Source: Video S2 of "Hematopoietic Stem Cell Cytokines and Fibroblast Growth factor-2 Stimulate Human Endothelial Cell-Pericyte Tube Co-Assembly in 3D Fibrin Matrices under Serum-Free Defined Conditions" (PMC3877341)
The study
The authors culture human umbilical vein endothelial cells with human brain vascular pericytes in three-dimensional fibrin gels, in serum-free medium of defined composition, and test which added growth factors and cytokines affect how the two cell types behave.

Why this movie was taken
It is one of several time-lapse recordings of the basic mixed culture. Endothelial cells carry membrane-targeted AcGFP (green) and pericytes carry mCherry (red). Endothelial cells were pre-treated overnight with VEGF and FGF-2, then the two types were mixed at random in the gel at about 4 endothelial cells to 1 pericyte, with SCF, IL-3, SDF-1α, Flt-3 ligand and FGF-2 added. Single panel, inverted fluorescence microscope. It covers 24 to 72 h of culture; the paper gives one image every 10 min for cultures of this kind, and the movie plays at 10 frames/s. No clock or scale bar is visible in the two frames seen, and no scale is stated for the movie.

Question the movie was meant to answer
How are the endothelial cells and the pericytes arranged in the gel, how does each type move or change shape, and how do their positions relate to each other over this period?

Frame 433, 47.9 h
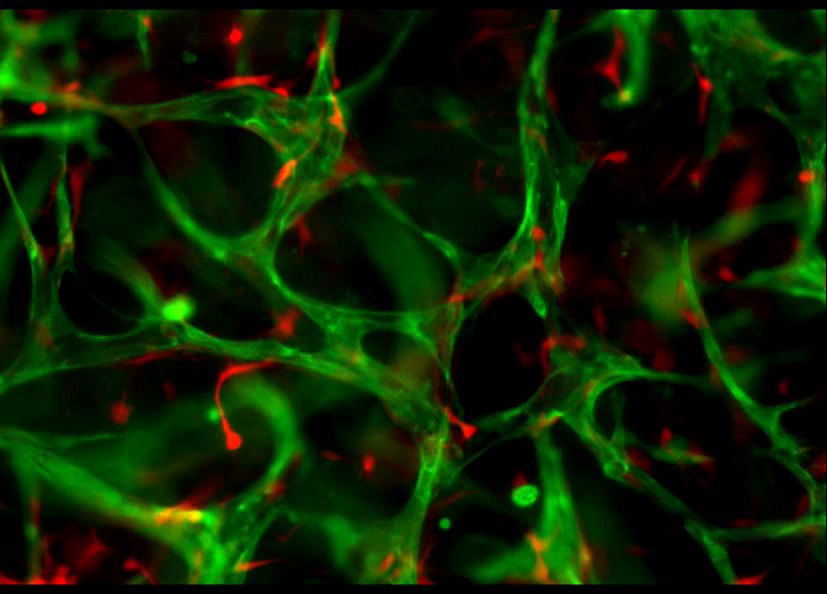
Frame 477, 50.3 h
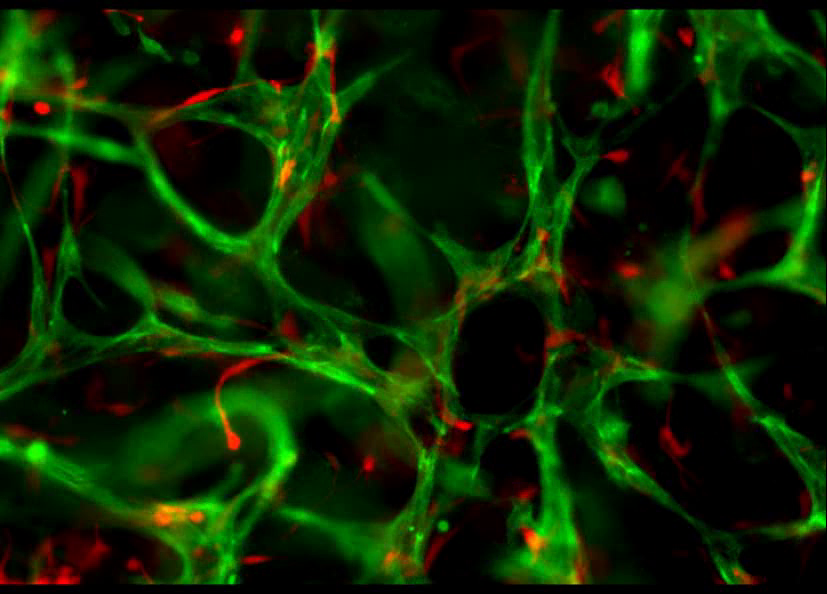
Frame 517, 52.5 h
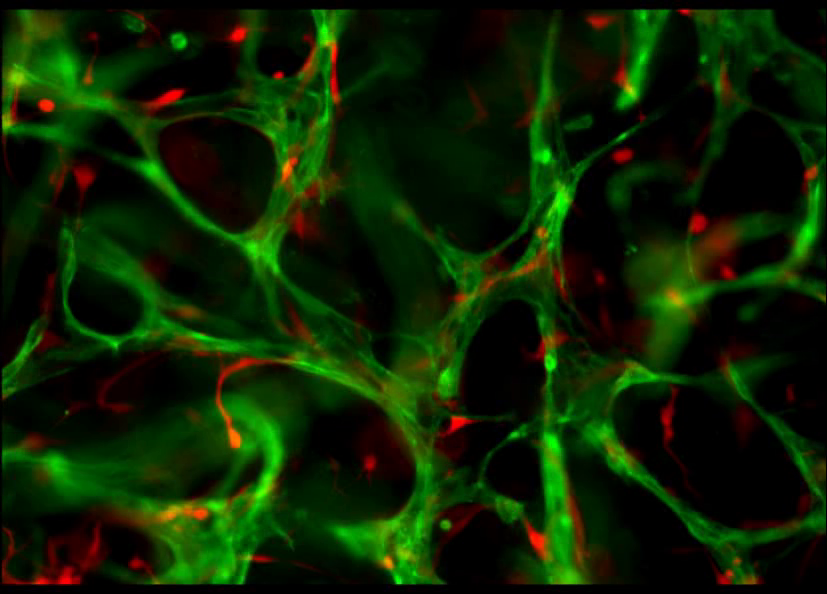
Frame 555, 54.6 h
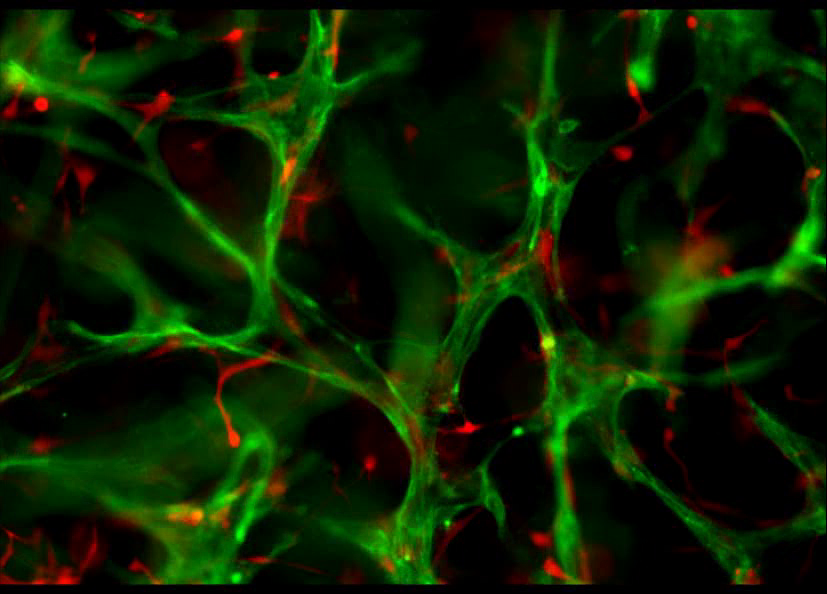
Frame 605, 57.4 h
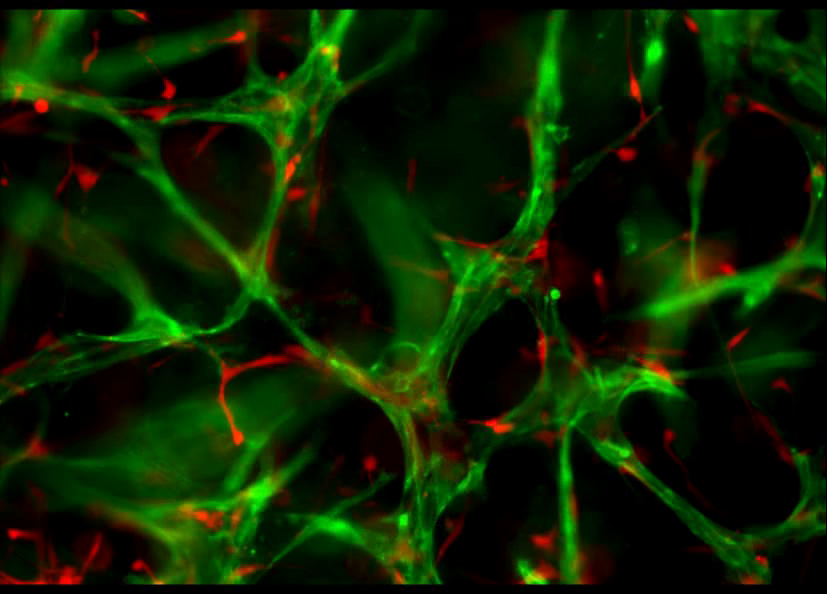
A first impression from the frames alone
A pericyte spans a gap first, and an endothelial cord then forms along it. From about 47 h a compact pericyte lies in the space between two cords. By 51 to 54 h it is an elongated spindle pointing from the upper junction to the lower strand. The two older parallel endothelial strands then part (about 55.1 and 55.6 h), and by about 56 to 57 h one cord occupies the pericyte's line. The notes record similar pericyte-first sequences at 38 to 41 h (upper-left to central junction) and 43.7 to 45 h (left). Known models stress pericytes following endothelial tubes; this order suggests pericytes can template a link. The order in projection is seen; guidance is inference.

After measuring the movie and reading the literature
Vessel link reorganised beside a pericyte, not templated
In one event a pericyte lay near the route before the final vessel cord settled there, but blood-vessel cells already joined the two ends in every frame measured, so the "new" cord looks like an existing link that lost its side strands and straightened beside the pericyte.

What cannot be tested comes first: there is no depth information, ablation, force measurement or endothelial-only movie, so cause is open. The reader proposed that a pericyte crossed an empty space and endothelium then built a cord along it.

The pericyte is real. It is compact near 46-50 h and a spindle by 51-52 h. At one point on its axis it sat in an endothelial hole before green signal arrived: green 7-8 at frames 477-505, about 50 by 531-541, at similar red, which excludes simple bleed-through.

The space was not an unbridged gap. Until frame 411 a broad endothelial sheet covered it, and a hole then opened within that sheet. In 105 of 105 decoded frames from 401 to 609 continuous green joined the two ends, never below 38 grey levels, against 0-6 in empty gel. A faint middle strand existed about 10 pixels to the pericyte's side before the outer strands broke. This meets the reader's own refuting condition.

The right strand then snapped (557-565) and the lower-left strand separated (about 563-575). The surviving strand brightened while total green in the strip fell, and its ridge swept from 18 to 4 pixels from the pericyte's earlier axis. I infer tension between anchored junctions; guidance or anchoring by the pericyte remains possible (about 15%).

Neither of the other two cited events is a pericyte-first bridge (0 of 2): one is a broad cord throughout, the other a tip passing a pericyte and going on into empty gel.

Across the field, pericyte signal was enriched 1.5-1.7-fold where endothelium was about to arrive, in the main movie and S3. That alone favours the reader. It was at least as enriched where endothelium had just left: ratios 0.75 and 0.73, rising to 0.91 and 0.98, then 1.10 and 1.14, with wide intervals, under stricter pericyte thresholds. S1 and S4 were undecided. So 0 of 4 mixed-culture movies shows a detectable pericyte-first excess, but rare templating is not excluded. Sprouting movie S6 leaned pericyte-first, in keeping with the authors' remark about sprouts (Fig 11).

The paper's viewed figures do not show this event. Figure 4 shows that pericytes increase tube area, but not that they route links. Bridging pericytes as guides or regression remnants are already in print, and tube remodelling with pericytes is ordinary in such cultures. What is left as new is one event's timing, so I score it low.

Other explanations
1. Pericyte guides or anchors the surviving strand (about 15%). For: local precedence; 1.5-1.7-fold enrichment before arrival; the ridge converges on the pericyte's earlier line. Against: the link was never absent (105/105 frames) and formed to one side; no excess over the time-reversed control.
2. Different depths, overlap by chance (about 8%). For: widefield; offset until about frame 590. Against: similar focus, and both shift at 585-601.
3. Bleed-through or compression (<2%): at equal red, green varied sevenfold.
4. Pericyte pulls strands apart or contracts the link: not separable from endothelial tension; untested.

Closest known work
Nearest: PMC6173884 (opened, passages): pericyte nanotubes bridge facing vessels and sprouts; reviews pericytes bridging opposing sprouts and 'guiding (pioneering) pericytes'. Same idea; fixed tissue, so no order in time.
PMC12321763 (opened, passages): review giving bridging pericytes as regression remnants, migrating cells or guides for angiogenesis; brain, not gel.
PMC3877341 (source, passages): sprouts appear directed to pericytes; differs in being monolayer sprouts.
PMC11219904 (opened, passages): collagen co-culture; pericyte recruitment accompanies remodelling to narrower, longer tubes; no single link followed in the passages read.
PMC6770602 (opened, passages): in aortic rings pericytes move independently of endothelium.
PMC8669669 (opened, passages): chick capillary meshes coalesce into single vessels; similar geometry, but flow present.
Left as new: only the frame-by-frame order of one event, too little to count as a finding.

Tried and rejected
Claim that pericytes generally trail departing endothelium: dropped. It held at the base red threshold and for two other green thresholds in the main movie and S3, but vanished with stricter red thresholds. Link-like arrival patches over 25% red: 4 of 47 (0.085, random placement 0.032) in the main movie and 3 of 97 (0.031, null 0.015) in S3, slightly above chance and so in favour of the rival; loss patches 0.070 and 0.068. The eight candidates viewed (four per movie) were cord-edge cells, clumps, border or focus changes; 0 of 8 was a clean bridge across open gel. S5 unusable: 637-1,048 pixels at one hour. No scale assigned.

